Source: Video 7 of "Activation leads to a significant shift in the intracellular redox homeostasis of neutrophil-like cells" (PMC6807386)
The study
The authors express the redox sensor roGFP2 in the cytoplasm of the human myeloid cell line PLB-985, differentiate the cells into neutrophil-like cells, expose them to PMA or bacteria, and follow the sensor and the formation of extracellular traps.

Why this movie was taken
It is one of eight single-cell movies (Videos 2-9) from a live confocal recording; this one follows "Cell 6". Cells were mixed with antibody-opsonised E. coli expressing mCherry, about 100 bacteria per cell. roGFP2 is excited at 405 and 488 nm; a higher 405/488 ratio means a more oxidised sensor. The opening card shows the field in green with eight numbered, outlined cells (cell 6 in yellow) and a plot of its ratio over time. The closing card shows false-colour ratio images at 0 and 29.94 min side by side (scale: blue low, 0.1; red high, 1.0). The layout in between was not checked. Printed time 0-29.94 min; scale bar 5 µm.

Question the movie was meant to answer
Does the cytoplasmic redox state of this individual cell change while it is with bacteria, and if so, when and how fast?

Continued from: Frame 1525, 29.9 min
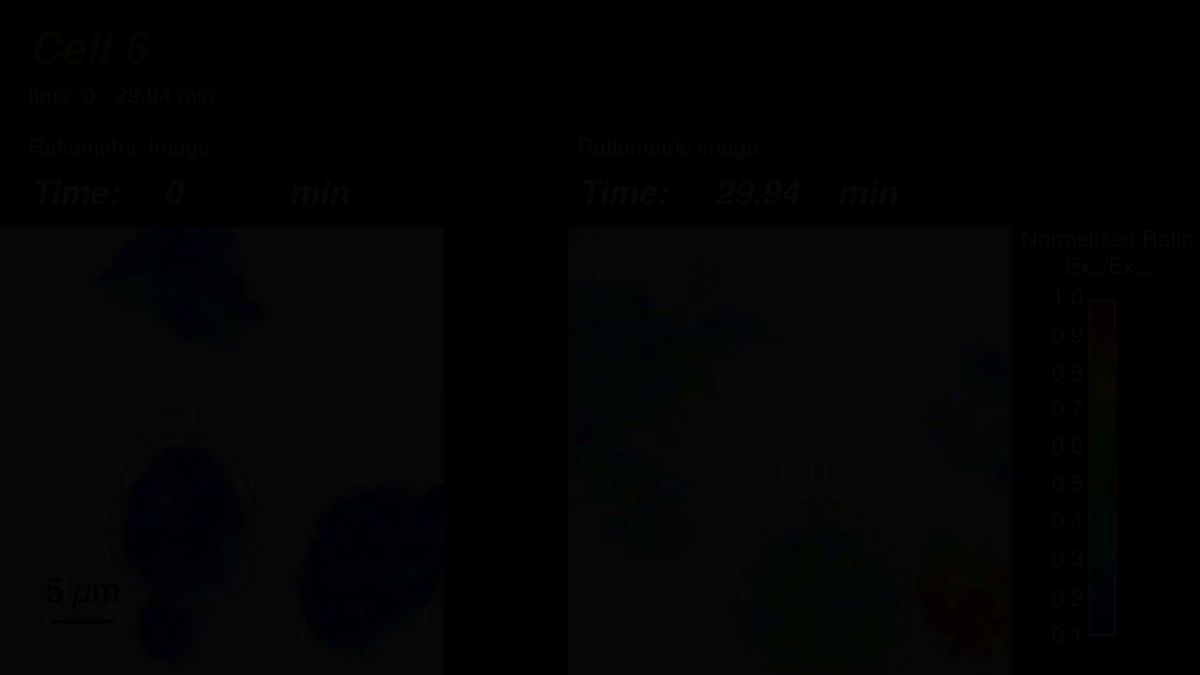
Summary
Cell 6 is a motile phagocyte whose cytosolic redox state depends on oxidant production balanced against NADPH-dependent repair. Its roGFP2 ratio starts flat at about 0.15 in the images, so the sensor is largely reduced. A bacterium touches its flank until about 0.75 min and is then lost from view. Over the next several minutes the cell extends and withdraws pseudopods, including a broad branched front at 4.71 min, without clear capture or oxidation.

From 7.8 to 9.2 min it pushes a lobe against a bacterial cluster, and the ratio begins to rise at about 8.5 min. Small mCherry spots lie within its profile from about 9.8 min and a larger load from 16 min. The ratio climbs to 0.3 by 16.5 min, holds there until about 23, then climbs again to 0.45 by 26.4 and about 0.47 at 29.94. Cytoplasm away from bacteria follows the same course. In neutrophils, antibody-coated bacteria activate NOX2 at phagosomes, so oxidants outpacing repair are the likely cause. Cell 6 keeps moving and stays intact, though these markers would not show extracellular DNA.

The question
Yes: cell 6's cytoplasm oxidises. The movie answers whether, when and how fast clearly, but the cause only partly. The opening plot shows about 10 min of stability, then a rise from 0.2 to about 0.43 by 30 min, with a fitted rate of 0.014 per min. Cell averages from the images agree in size but place the first departure slightly earlier, at 8-8.5 min, and show two faster steps of about 0.03 and 0.04 per min around a 6-min plateau. The plateau is visible in the plot too.

Bacterial contact near the onset suggests that capture triggers oxidation, but one optical plane cannot prove engulfment, and there is no NOX2 inhibitor or bacteria-free control. A few neighbours stay near 0.15-0.2 even when touching cell 6, which argues against imaging drift or a shared oxidant.

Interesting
1. Oxidation comes in two steps. The second starts near 23 min, in the same minute as a thin arm beside a large bacterial cluster is drawn into the cell. Fresh phagosomes may tip a balance that had been restored. I am confident of the plateau and second rise, but not of the cause. Test: three-dimensional imaging to time each uptake against the ratio, with and without NOX2 inhibition.

2. Cells differ sharply. One beside cell 6 reads about 0.7-0.9 from 29.2 min, while others are at 0.2-0.5, and visible bacterial load does not predict the ratio. Companion movies of the same field mark 0.029-0.062 per min for cells 2, 5, 7 and 8, so cell 6 is the slowest of these five. Cells may differ in NOX2 output, myeloperoxidase or repair capacity. I am confident of the variation, less so of the extreme value, because bacteria themselves read near the top of the scale without any sensor. Test: calibrate each sensor with oxidant and reductant, subtract the bacterial signal, and inhibit NOX2 or myeloperoxidase.

3. Cell 6 remodels vigorously before oxidising and keeps changing shape afterwards, so this moderate shift does not stop its motility. I am fairly sure of this; subtler effects are possible. Test: relate tracked speed and actin dynamics to ratio, with and without NOX2 inhibition.

